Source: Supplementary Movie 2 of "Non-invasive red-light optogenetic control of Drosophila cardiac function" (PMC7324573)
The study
The authors express light-sensitive opsins in the fly heart, illuminate intact animals with a 617 nm red LED, and image the heart at the same time by label-free optical coherence microscopy (OCM) to test how light affects its beating at different developmental stages.

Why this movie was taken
It is the early pupal example for the excitatory opsin ReaChR (UAS-ReaChR; 24B-GAL4, fed all-trans-retinal). Top: OCM cross-section of the intact pupa; grey level is back-reflected near-infrared light, not fluorescence. Early pupal hearts were imaged in their posterior segments; no structure is labelled. Scale bars 20 µm in both directions. Bottom: a plot that fills in as the movie plays, from 0 to 10 s; the black trace is "Dimension-Z" in µm (presumably the heart's axial diameter), the red asterisk is the current time point, and the red line shows the light, with vertical spikes for pulses. The pulse train is at 3 Hz; pulse width and power are not stated for this movie. Cross-sections were acquired at about 130 frames/s.

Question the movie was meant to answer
Does the heart's size or beating rhythm change in relation to the red-light pulses, and if so, how and when?

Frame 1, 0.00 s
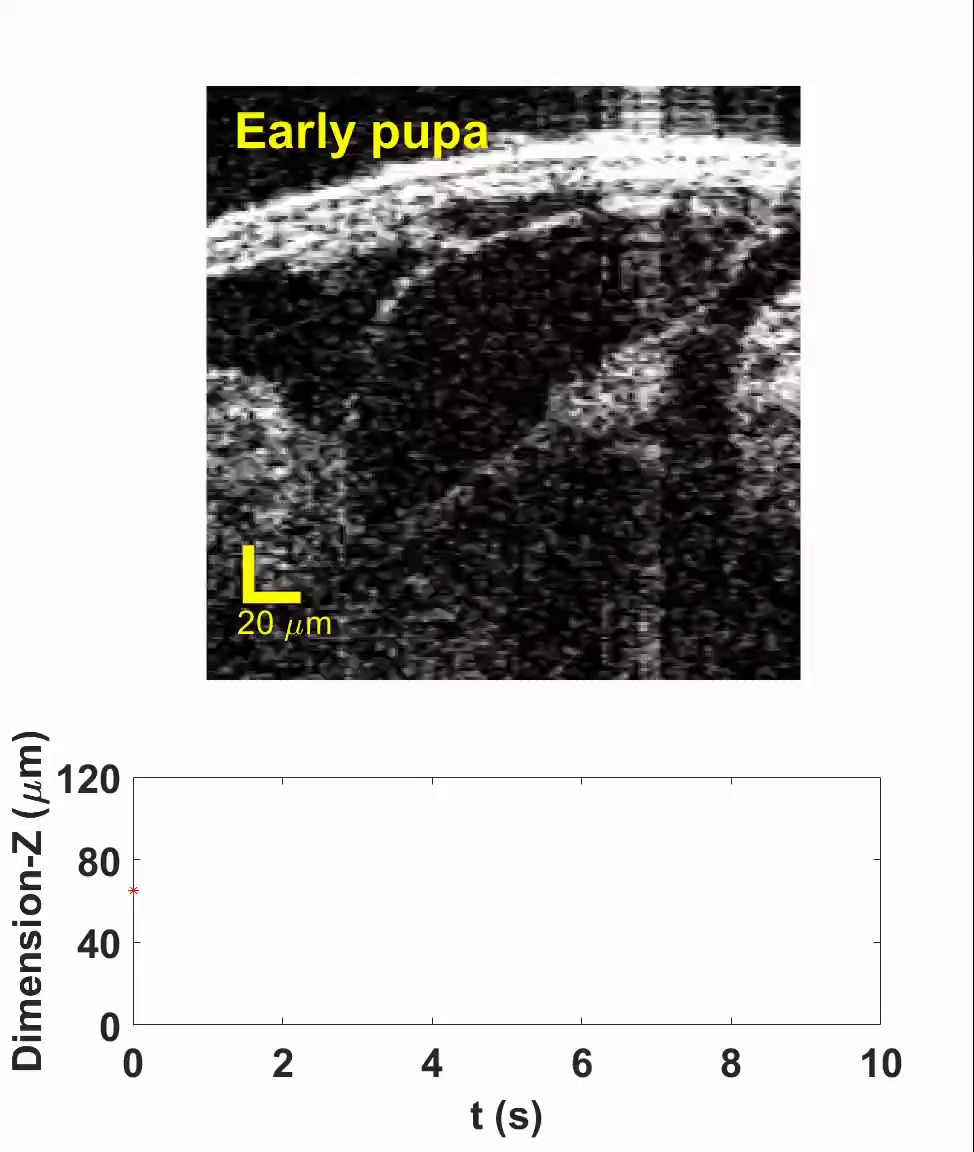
The fly heart is a simple muscular tube lying just beneath the dorsal body wall, here seen in cross-section in its posterior segments. The bright outer band is the pupal case with the underlying body wall. The large dark space beneath is most likely the heart lumen, since hemolymph scatters little light, enclosed by a thin, incompletely resolved wall of cardiomyocytes. The brighter granular masses beside and below it are probably fat body.

In flies generally, the beat is myogenic: cardiomyocytes depolarise, calcium enters and is released from internal stores, and the wall contracts and squeezes hemolymph along the tube before relaxing again. In early pupae, this rhythm is typically slow as metamorphosis begins. 24B-GAL4 drives ReaChR in mesoderm and muscle, so body-wall muscle may carry it too. With fed retinal as chromophore, red light should open this cation channel and depolarise the cells. The 3 Hz train therefore asks whether each pulse can trigger a beat and override the heart's own pacing.

The heart now has an open lumen, with an axial dimension of about 65 µm, and no light pulse has yet been plotted. The open lumen suggests a relaxed or filling tube, but one frame cannot establish the phase or the resting rhythm.

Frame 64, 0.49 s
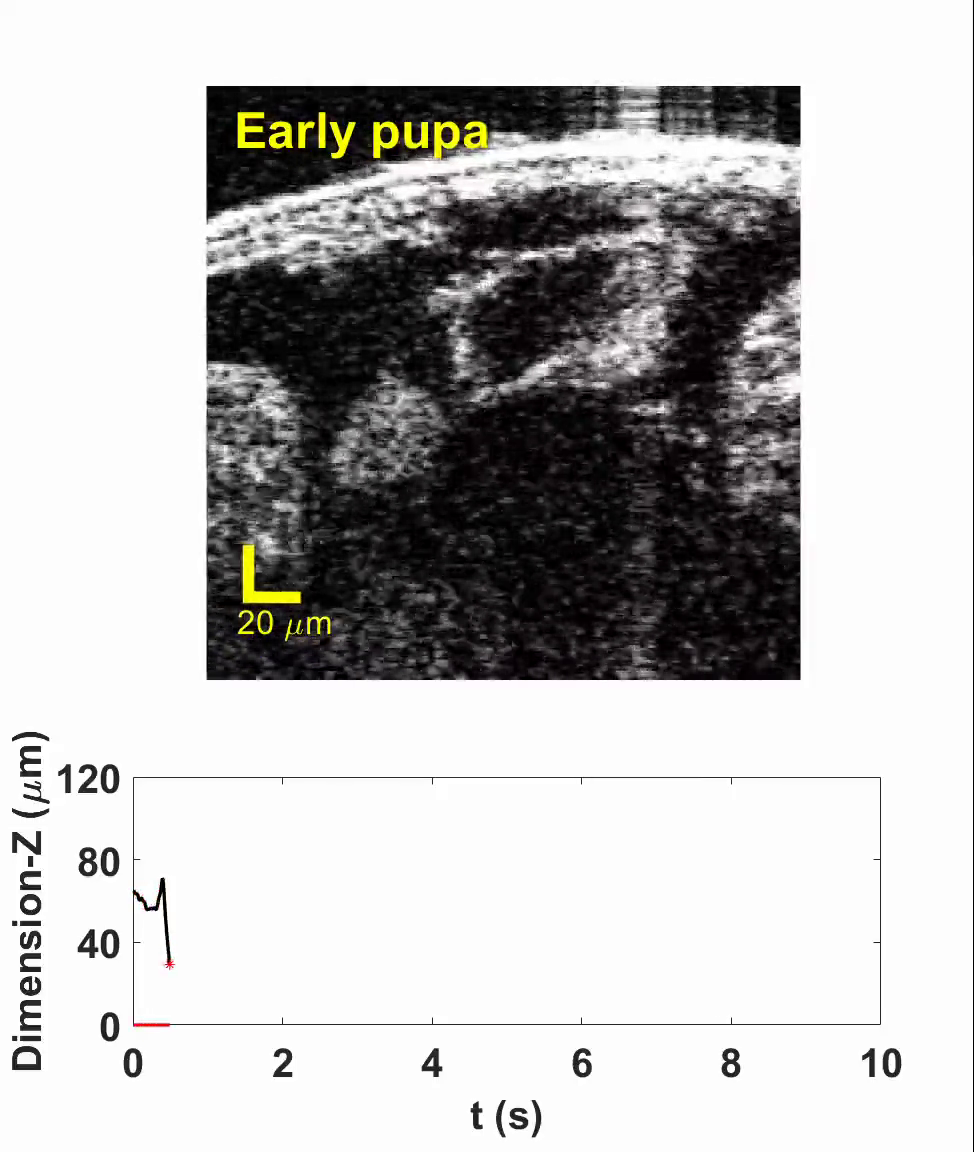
The heart has made a strong contraction on its own: the light trace stays flat, so this beat probably comes from the native myogenic pacemaker. The relaxed tube first narrowed slowly, from about 65 to 56 µm, and held there. It then swelled to about 70 µm by 0.40 s and within 0.1 s collapsed to about 29 µm, the lumen narrowed but still open.

The swelling is probably hemolymph pushed in by a neighbouring segment that contracted first, as in a travelling wave, though active relaxation is possible and one section cannot show direction. The fast collapse fits synchronous calcium-triggered shortening of the circular myofibrils. The wall bunches as its circumference shrinks and now shows as a clear ring.

A rounded cell mass now sits in space the tube vacated, perhaps fat body or a pericardial cell. The granular mass on the ventral wall moves with the heart, so it may be attached to or part of the wall, rather than fat body as suggested earlier.

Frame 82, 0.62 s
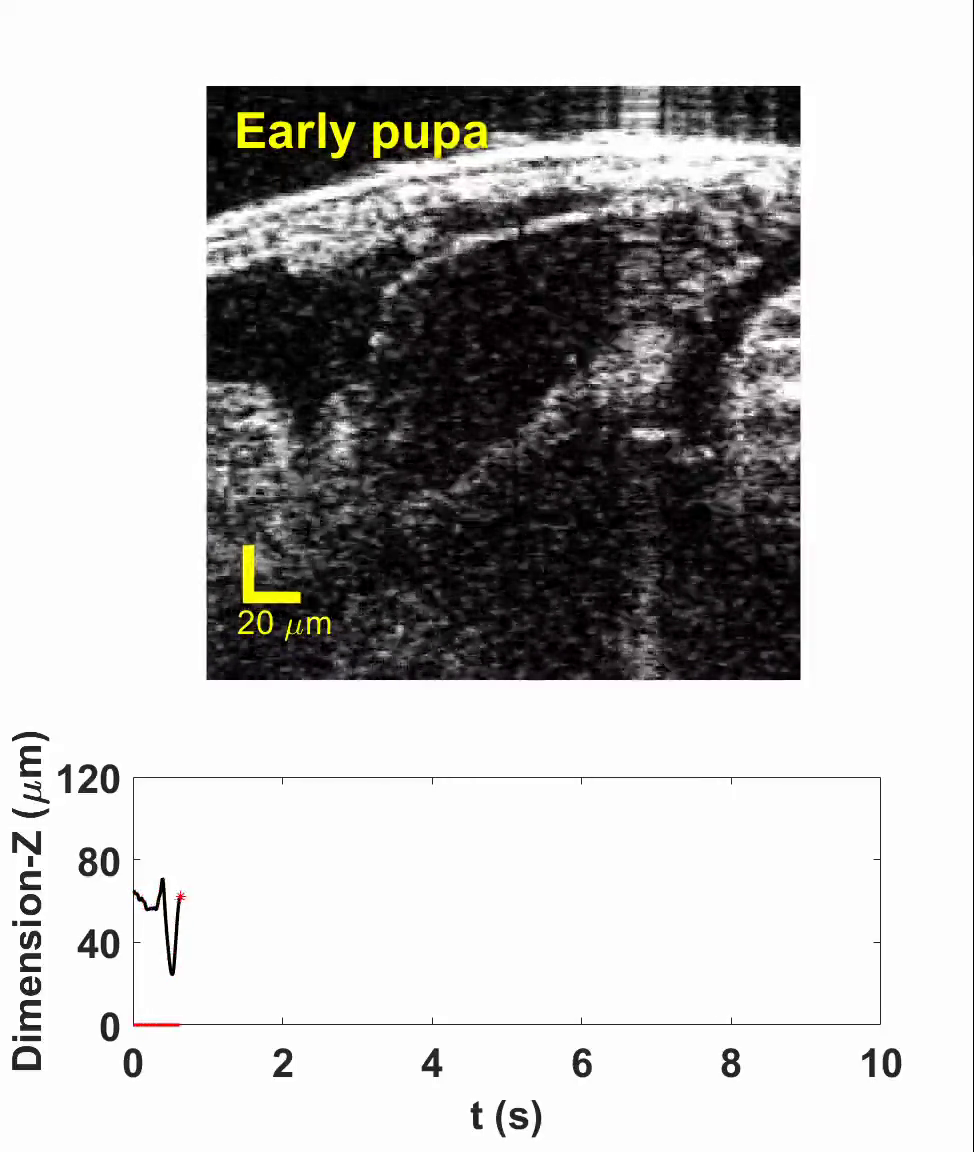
The heart has finished its contraction and is relaxing quickly, still with no light pulse. The tube reached its minimum of about 24 µm near 0.52 s, roughly a two-thirds reduction from its peak, and held there for only a few hundredths of a second. It then reopened to about 62 µm by 0.62 s, almost as fast as it closed, with the expansion slowing at the end.

Such a short hold suggests cytosolic calcium is cleared fast, probably mainly by SERCA, so cross-bridges detach. Stored elastic strain, pull from the alary muscles and inflowing hemolymph could then reopen the tube; the movie cannot separate these.

The ventral and one lateral wall travel furthest, but the dorsal wall also moves back about 10 µm toward the body wall, so any dorsal tether must give during the beat. The wall thins as it stretches, though its steep sides also reflect weakly. The neighbouring rounded mass largely leaves the section, probably displaced by the refilling heart. The granular mass stays with the ventral wall, supporting attachment.

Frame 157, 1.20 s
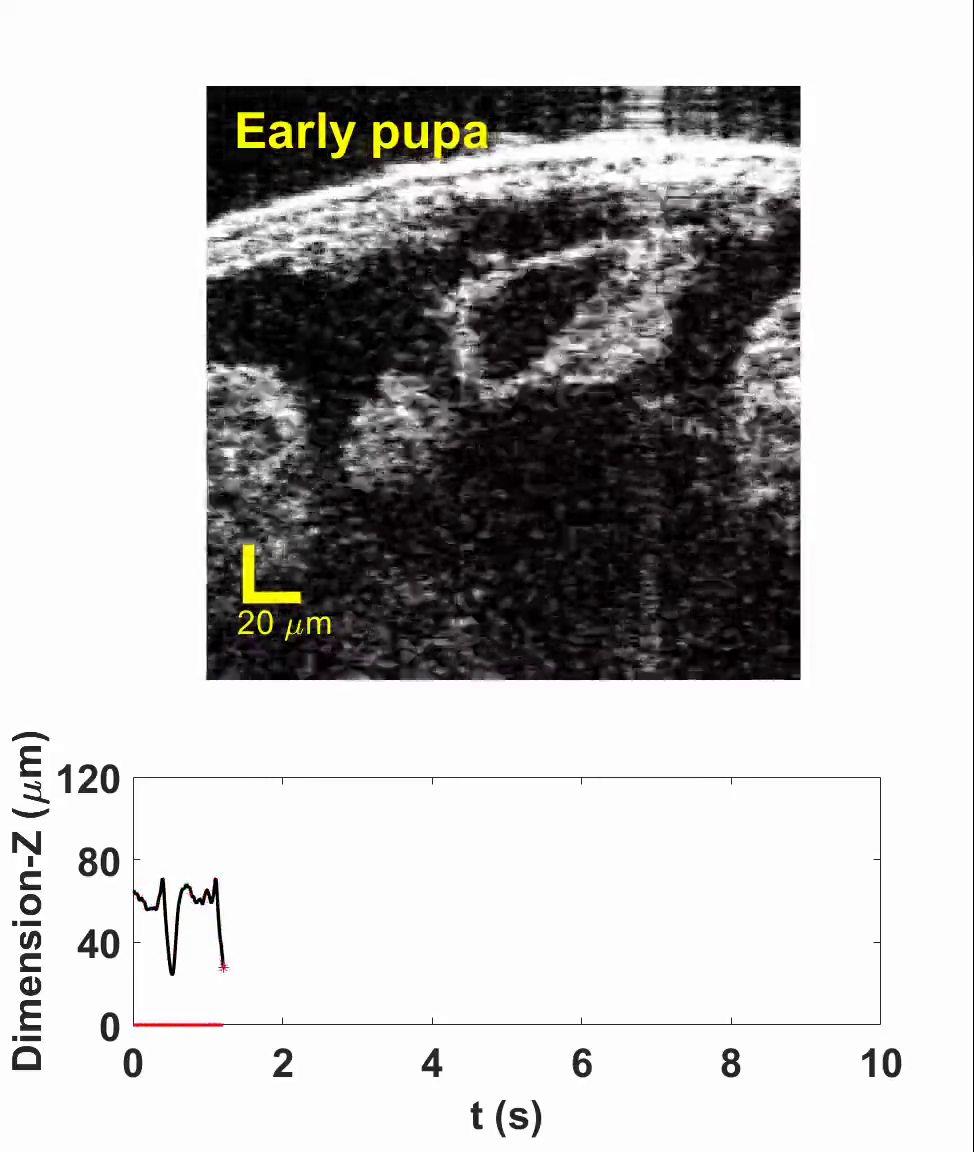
The heart has refilled and begun a second spontaneous beat, with the light trace still flat, so its own pacemaker sets this rhythm. The tube relaxed to about 68 µm by 0.73 s and stayed near 60-65 µm for roughly 0.3 s. It then swelled to about 71 µm near 1.1 s and collapsed to about 28 µm by 1.20 s. The two pre-contraction peaks lie about 0.7 s apart, suggesting a native rate near 1.4 Hz, though this is only one interval.

The brief swelling has now preceded both contractions, so it looks like part of the cycle and fits filling by a neighbouring segment contracting first. The wall again thickens into a clear ring, and the neighbouring rounded mass returns to the vacated space, supporting passive displacement.

A full contraction and reopening takes about 0.25 s, while 3 Hz pulses would come every 0.33 s. Following every pulse would therefore remove most of the resting pause.

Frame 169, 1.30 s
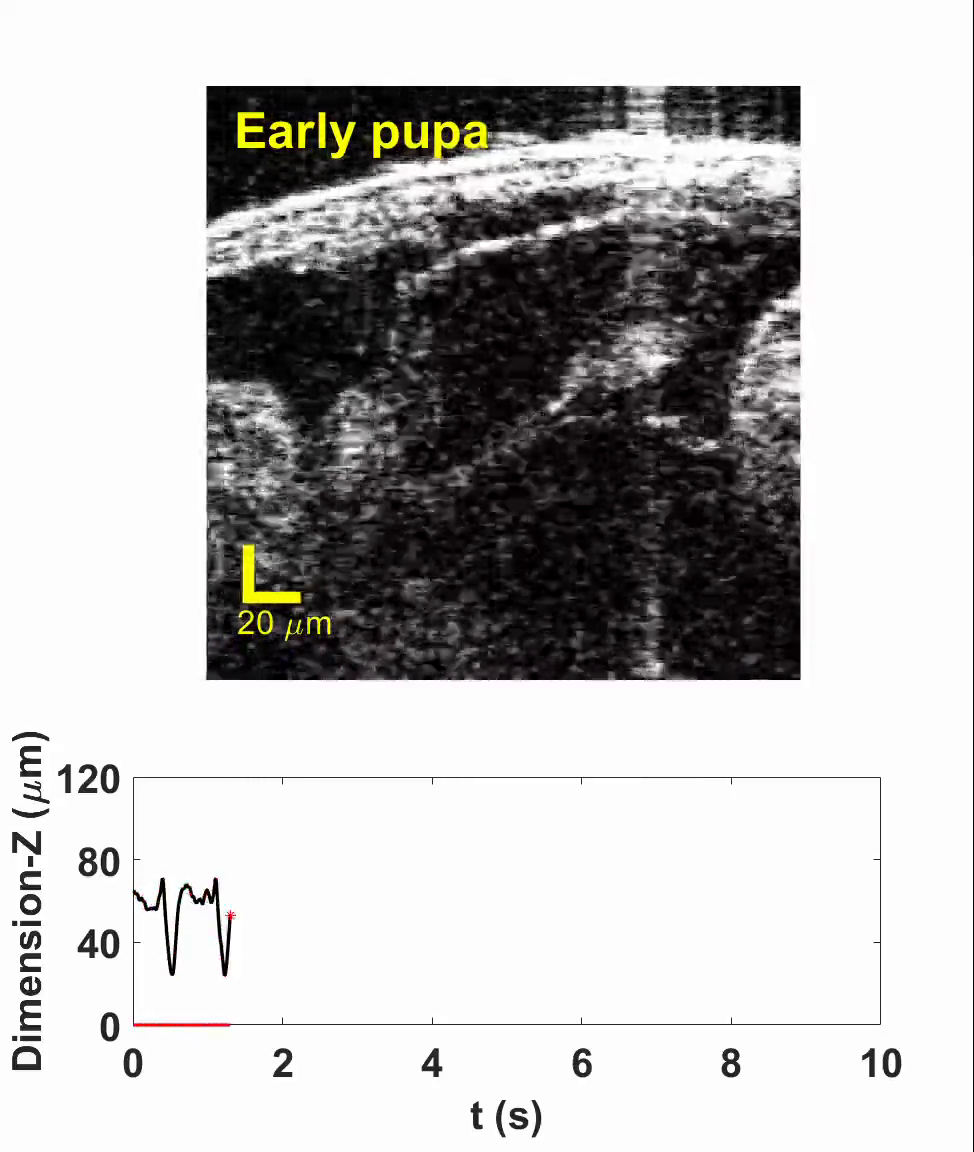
The heart reaches the end of its second spontaneous contraction and is relaxing, with the light trace still flat. The tube bottomed at about 24 µm near 1.22 s, the same depth as the first beat, then reopened through about 31 and 42 µm to 53 µm by 1.30 s. The two minima are about 0.7 s apart, matching the peak-to-peak interval and strengthening the estimate of a native rate near 1.4 Hz.

The equal depth suggests that the pacemaker activates the cardiomyocytes to a similar extent each time, giving a repeatable unpaced baseline. Reopening starts slowly and then speeds up, as expected if force falls while calcium is cleared and elastic recoil or inflow takes over.

The lateral wall expands against the neighbouring rounded mass, which narrows as the wall reaches it, direct support for passive displacement. The granular mass thins and moves ventrally with the wall, so it is probably attached tissue or bunched wall.

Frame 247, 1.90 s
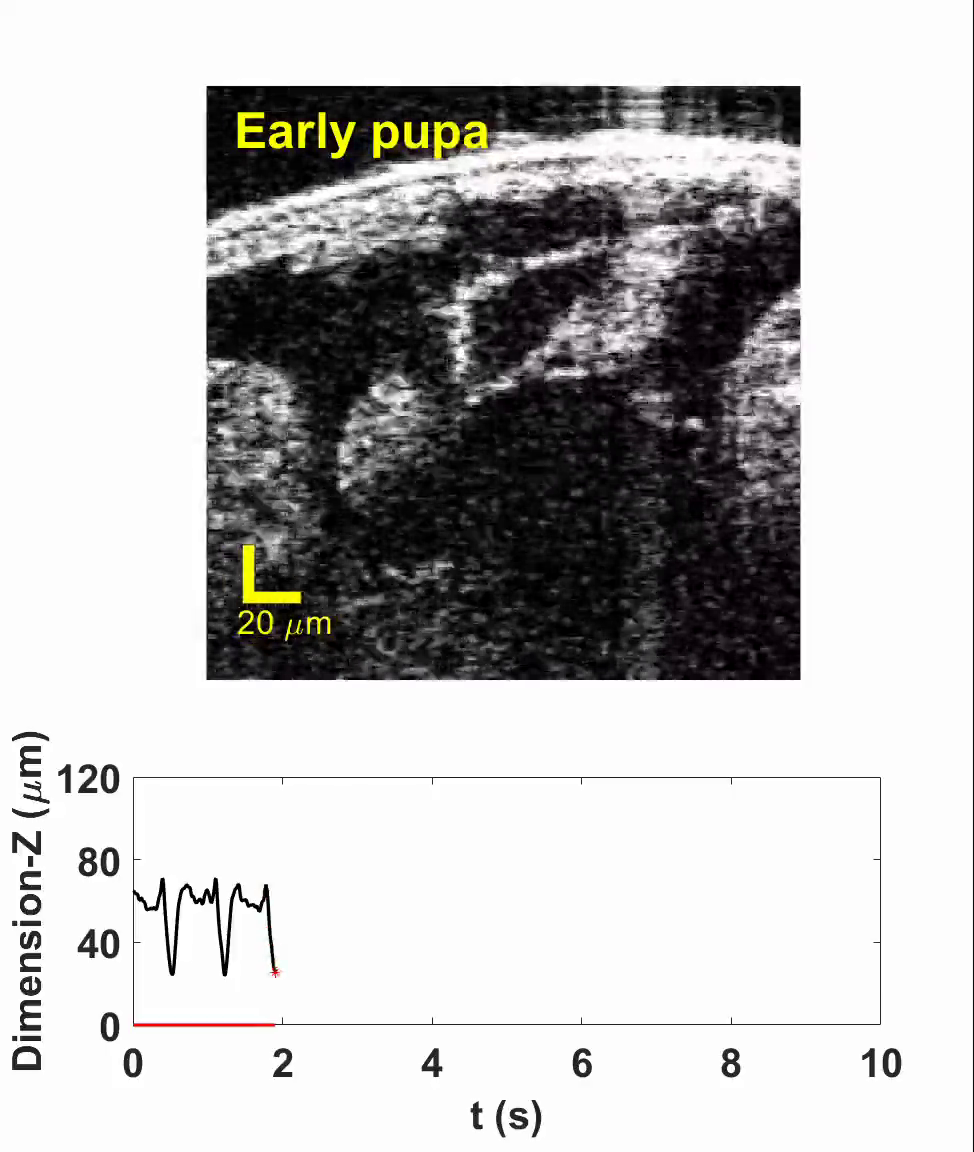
The heart completes another relaxation and fires a third spontaneous beat, still with no light pulse. The tube refills to about 68 µm near 1.40 s, drifts down to about 55 µm by 1.70 s, swells again to about 68 µm just before 1.80 s, then collapses to about 26 µm by 1.90 s. Pre-contraction peaks have been about 0.7 s apart twice, so the native pacemaker looks regular near 1.4 Hz.

The slow narrowing resembles the one before the first beat. It may reflect hemolymph draining into neighbouring segments or slowly rising wall tone, before the next filling pulse distends this segment. Swelling has now preceded all three beats.

As the ring tightens, its dorsal wall also pulls inward, widening the gap under the body wall, so the dorsal tethering is compliant. The granular mass stands out at 1.60 s and now seems to lie on the luminal side of the ventral wall; it could be an ostial or valve cell, but one unlabelled section cannot settle that.

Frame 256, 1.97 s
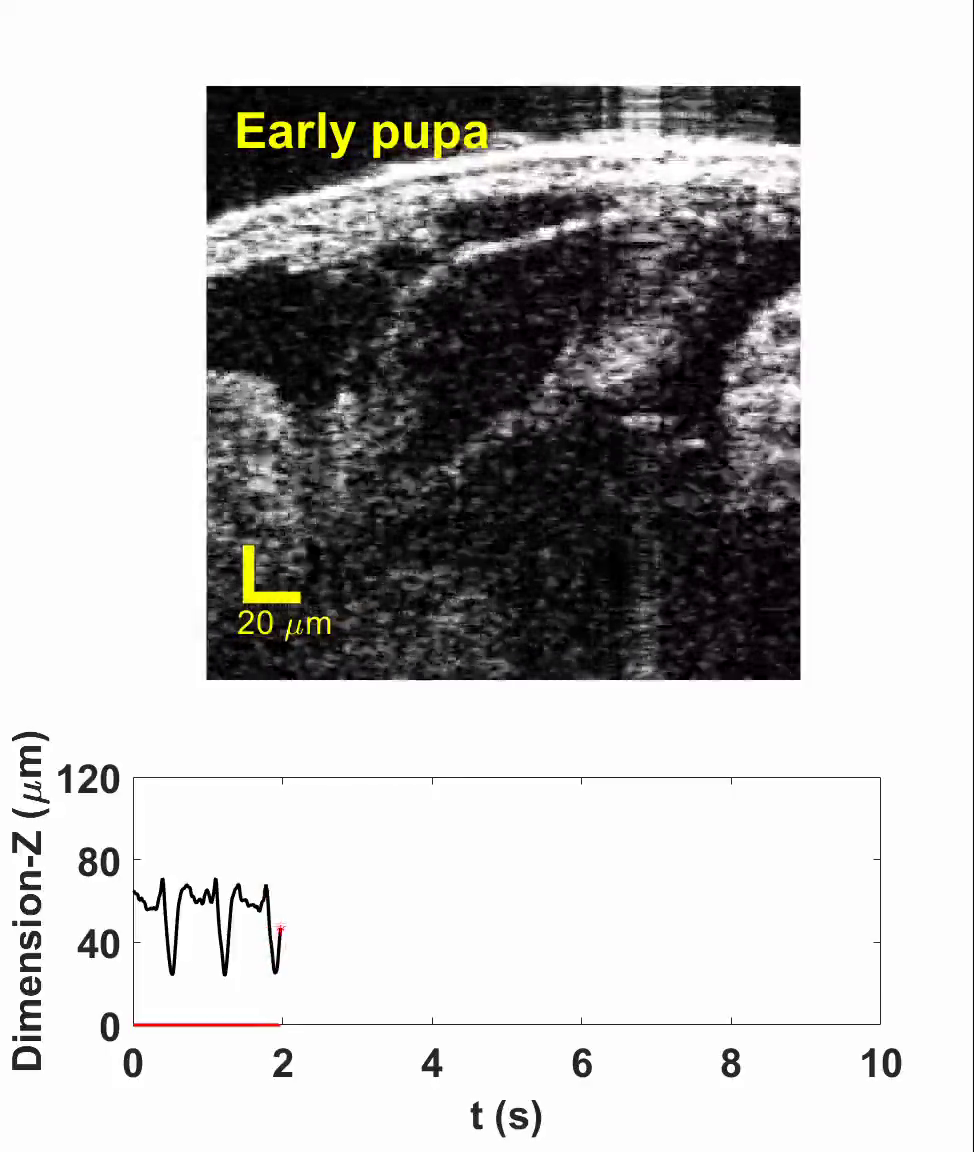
The heart ends its third spontaneous contraction and reopens, still with no light pulse. The tube bottoms near 25 µm just after 1.90 s, then widens through about 28 and 36 to 47 µm by 1.97 s. The three minima are evenly spaced at about 0.7 s and equally deep, making the 1.4 Hz native rhythm a firmer baseline for judging the pulses.

The lateral wall moves outward while the ventral wall descends, so the lumen gains area rather than merely changing shape. Hemolymph must therefore be entering this segment, from along the tube or through ostia, as the cardiomyocytes relax; the source is not visible. The dorsal wall also returns toward the body wall, as expected if elastic suspension or alary muscles help pull the heart open.

The granular mass reaches almost to the dorsal wall at full contraction, then separates from it and travels down with the ventral wall. That supports ventral attachment, and it may help narrow that side of the lumen during systole.

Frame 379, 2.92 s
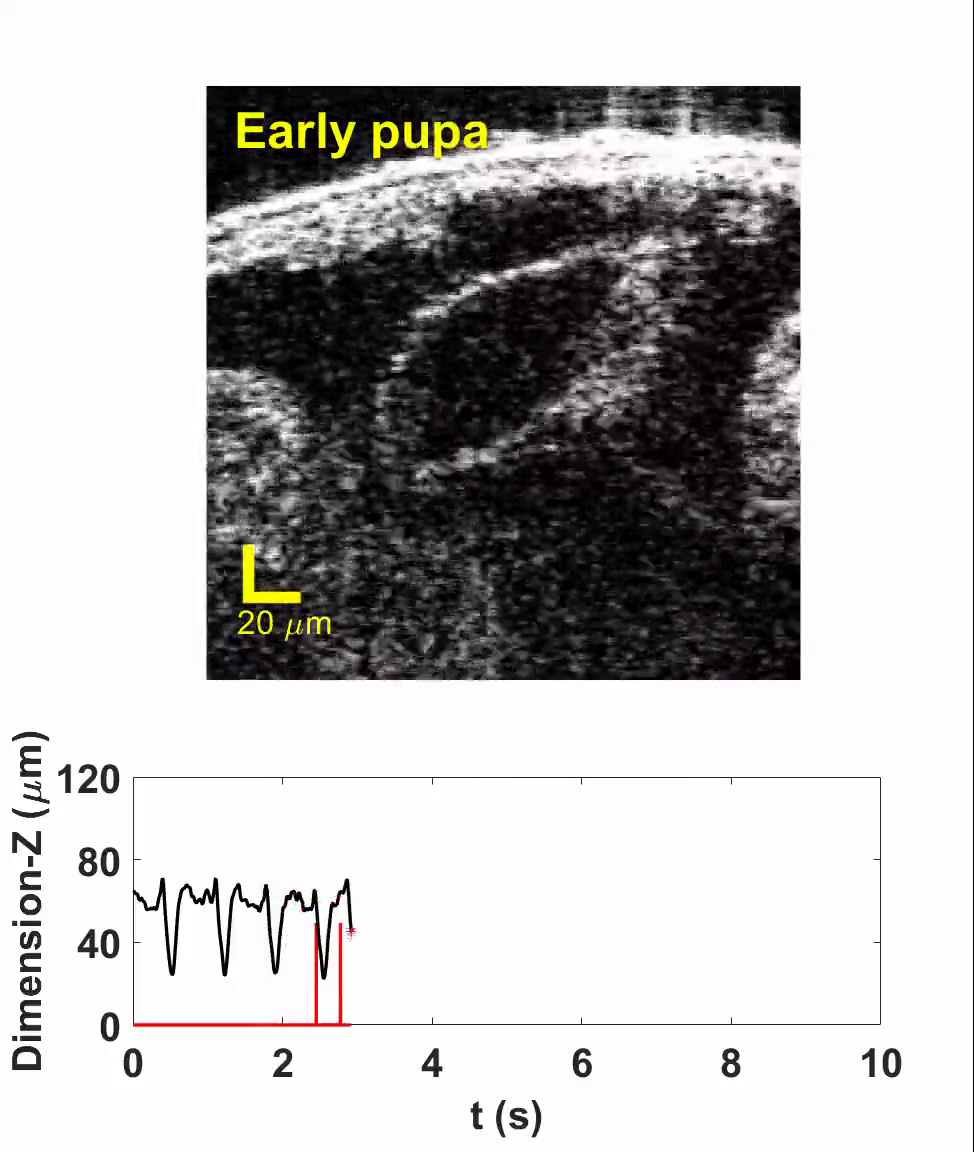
The heart fires a beat well ahead of its own schedule, the first sign that red light may be driving it. The unpaced tube refilled to about 65 µm, narrowed to about 55 µm, and was already swelling again when the first pulse arrived near 2.45 s. Its dorsal wall was moving inward as that pulse began, and the tube closed to about 22 µm by 2.55 s. This contraction came about 0.64 s after the last, at nearly its native time, and started too early to be a response to the light. The native intervals have thus shortened slightly, from about 0.70 to 0.64 s, without help from the pulses.

The second pulse, near 2.78 s, caught the tube almost refilled. The wall started inward about 0.07-0.09 s later; the heart widened to about 70 µm at 2.86 s, then closed to about 45 µm by 2.92 s, its wall gathering into a clear ring. This peak follows the last by only about 0.43 s, against roughly 0.7 s before. ReaChR current probably brought the cardiomyocytes to threshold early, after they had recovered from the previous beat; one premature beat is not yet proof.

The tube was widening both before and after the second pulse, so this segment may still contract after a neighbour rather than simultaneously, although late refilling could account for it.

